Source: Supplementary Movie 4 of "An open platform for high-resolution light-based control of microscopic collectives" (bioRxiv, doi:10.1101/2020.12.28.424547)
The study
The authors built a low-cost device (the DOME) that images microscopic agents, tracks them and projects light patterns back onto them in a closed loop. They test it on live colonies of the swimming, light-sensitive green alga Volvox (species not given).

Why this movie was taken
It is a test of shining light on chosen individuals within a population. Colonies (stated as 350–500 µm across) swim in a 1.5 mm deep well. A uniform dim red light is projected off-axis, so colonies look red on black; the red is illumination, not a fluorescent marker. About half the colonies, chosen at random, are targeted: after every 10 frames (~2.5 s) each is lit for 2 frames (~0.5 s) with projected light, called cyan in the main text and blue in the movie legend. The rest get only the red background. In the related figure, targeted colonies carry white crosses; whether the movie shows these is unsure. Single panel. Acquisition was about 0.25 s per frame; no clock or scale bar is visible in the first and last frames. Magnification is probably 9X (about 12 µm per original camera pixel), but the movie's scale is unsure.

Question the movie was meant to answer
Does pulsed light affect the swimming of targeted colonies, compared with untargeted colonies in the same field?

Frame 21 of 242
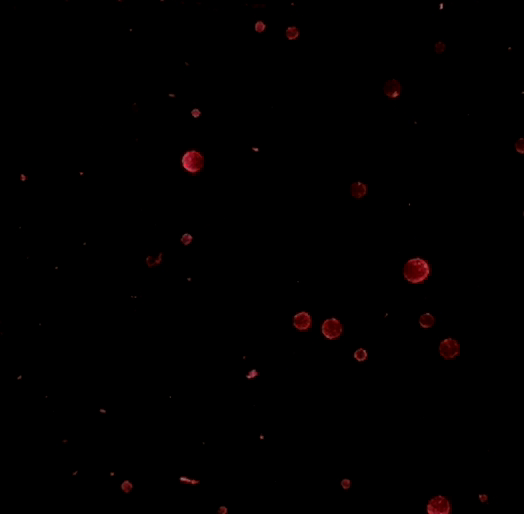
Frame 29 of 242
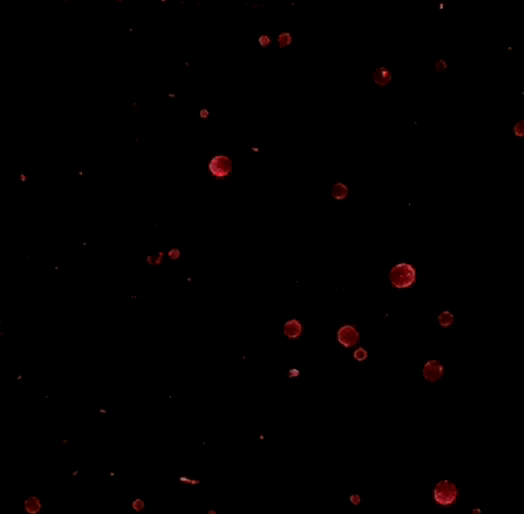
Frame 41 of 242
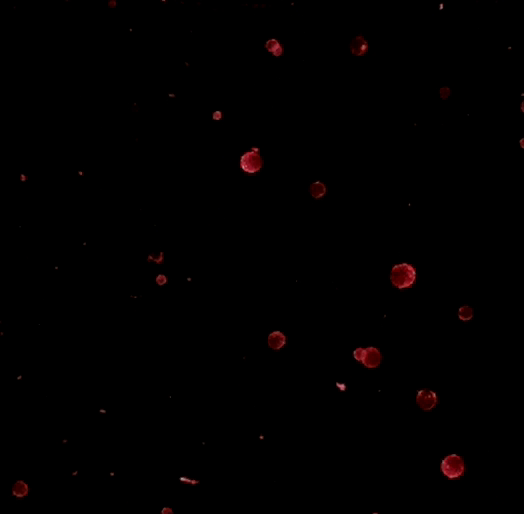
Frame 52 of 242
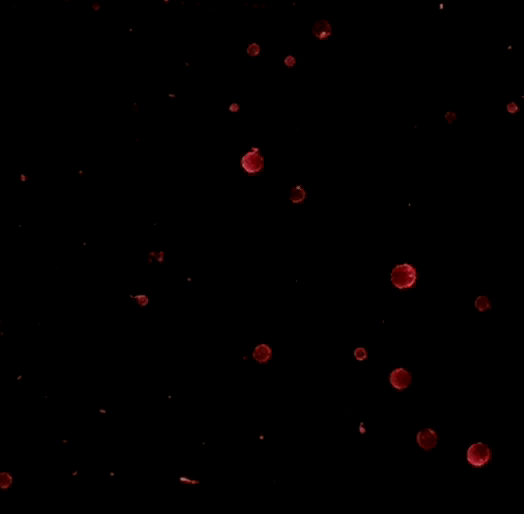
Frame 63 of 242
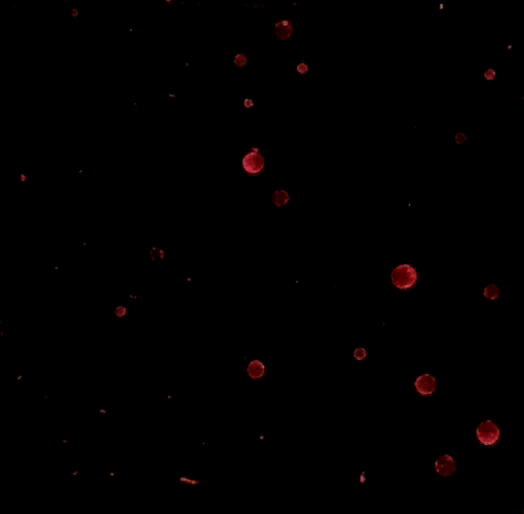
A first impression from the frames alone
A fast, shape-changing body swims in wide clockwise arcs and may be one individual circling through the field. Seen: the body crosses rightward in frames 21-41, turns down by 52-63 and leftward by 65-77. A similar body moves left and up in the lower-left corner at 138-151. Another comes up the left edge at 191-229 and curves rightward by 235-242. Each visible segment turns clockwise, if only slightly at 138-151. The notes record a bending outline, speed up to twice that of a typical colony, and no slowing when caught by projected light at the fifth pulse. Inference: the segments could join into one large clockwise loop, since the gap along the bottom needs roughly the speed seen. Persistent one-handed circling is known for self-propelled bodies that rotate near a surface. Candidates are a curved Volvox fragment with beating cells, or a contaminating swimmer such as a rotifer, worm or ciliate. The missing photoresponse favours the latter.

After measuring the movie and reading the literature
Tiny animals, probably rotifers, swim among the Volvox
The odd fast body in the movie looks like a rotifer, a microscopic animal that probably came with the algae; similar bodies in one sister movie turn both ways, so a fixed clockwise habit is not supported.

The first reader's body is real. It is present from frame 1, earlier than stated, and leaves through the bottom edge at about frame 77. A similar body crosses the lower-left corner in frames 134-151, and another climbs the left edge and turns right in frames 191-242. All three segments turn clockwise on screen. Median speed is 4.2-5.3 px per frame, roughly 200-250 um/s if one pixel is 12 um, against 1.9 px per frame for 22 moving round colonies. In Movie 2 such bodies are no faster than the colonies.

Brightened crops show a rounded front and a thin rear part that stretches, bends and shortens within one or two frames, in all three segments. It is 150-225 um long and paler than the colonies. This fits a small rotifer at low power and fits a rigid Volvox piece badly. The rotifer label is inferred; no mouth crown or jaws can be resolved.

Supplementary Movie 2 contains several such bodies at once. Of 30 elongated tracks, 10 turned clockwise, 15 anticlockwise and 5 hardly at all. These are automatic tracks with individuals recounted, and the colonies there also turn mostly anticlockwise, which could add anticlockwise cases. Even so, a fixed clockwise habit is not supported. Within segment A the radius halves, so it is not a steady circle either.

Could it be one animal? The gap along the bottom edge needs 4.2-4.4 px per frame, near the measured speed. The left-edge gap needs a detour or pause, which speaks against a simple loop. One individual is plausible, not shown.

The missing photoresponse cannot be claimed. Of 12 pulses with the body in view, one lit it alone, at frame 69, one caught it in a colony's halo, and ten left it red. It did not stop after frame 69, but one exposure is too few. That frame does suggest that the device once took the body for an agent; the Methods accept any contour passing size and compactness filters. It was not a steady target, and whether such bodies entered the speed data of Fig. 2h is unknown.

Keyword searches of the paper and the full supplement text found no mention. Fig. 1e has an unlabelled irregular body of about 155 um, animal or debris. Rotifers in algal cultures are ordinary (abstracts). This is a technical caution, not new biology.

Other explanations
1. Curved Volvox fragment with beating cells (about 0.05). For: reddish under red light, moves. Against: extending and retracting rear part, paler than colonies. Light response does not decide: one direct pulse.
2. Ciliate, flatworm or small worm (about 0.10). For: size, speed and bending fit some. Against: distinct narrow rear part behind a wider body.
3. Inherently clockwise swimmer near a surface (about 0.05). For: 3 of 3 segments clockwise here. Against: radius halves within A, long straight run in C, both signs in Movie 2.
4. Drift or field rotation (about 0.02). Against: round colonies here turn mostly the other way (11 clockwise, 22 anticlockwise of 40) and most are slower.
5. Two or three individuals of one kind (about 0.4). For: Movie 2 holds several per field; B to C gap does not fit a simple loop. Against: never two noticed in view here; A to B gap fits one speed.
6. Imaging artefact (<0.01): followed over dozens of frames.

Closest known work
Nearest opened: PMC12473341 (passages), Brachionus plicatilis swimming: controls about 77 um/s, some treated animals above 150 um/s, small repetitive circles at high bisphenol A. Same: rotifer swimming, circling possible. Differs: another species, slower, toxicant, no Volvox, and only small circles.
PMC10121490 (opened, passages): rotifer swimming tracked on video. Same: method. Differs: no algae-colony experiment or projected light.
PMC11009755 (opened, passages): later DOME paper; says Volvox was the original agent; no hit for rotifer or contaminant.
PMC4661893 (not opened, abstract): rotifers and ciliates crash algal ponds. Same: rotifers invading algal culture. Differs: Chlorella, open ponds.
PMC2920248 (not opened, abstract): Volvox phototaxis, background only.
What is left as new: only that such bodies are present, unreported, in these Volvox movies, and that the device lit one once. Six searches found no paper on this.

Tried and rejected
One circle through segment A: poor (rms 7.7 px), radius halves. Fixed handedness as a trait of these bodies: not supported, 10 of 30 clockwise in Movie 2. Size as an identity test: B has larger median area than A and C, but ranges overlap, so it cannot decide. Missing photoresponse: untestable, since only 1 direct and 1 halo exposure occurred. Speeds around pulses that left the body red also vary, including a dip at pulse 211 (4.30 to 2.83 px/frame), so one pulse means little. Attraction to green light: lead only. Two edge tracks in the automatic elongated class (frames 14-41, 201-242) are not this body and were left out. A count of lone lit animals in Movie 2 was not made for want of calls.

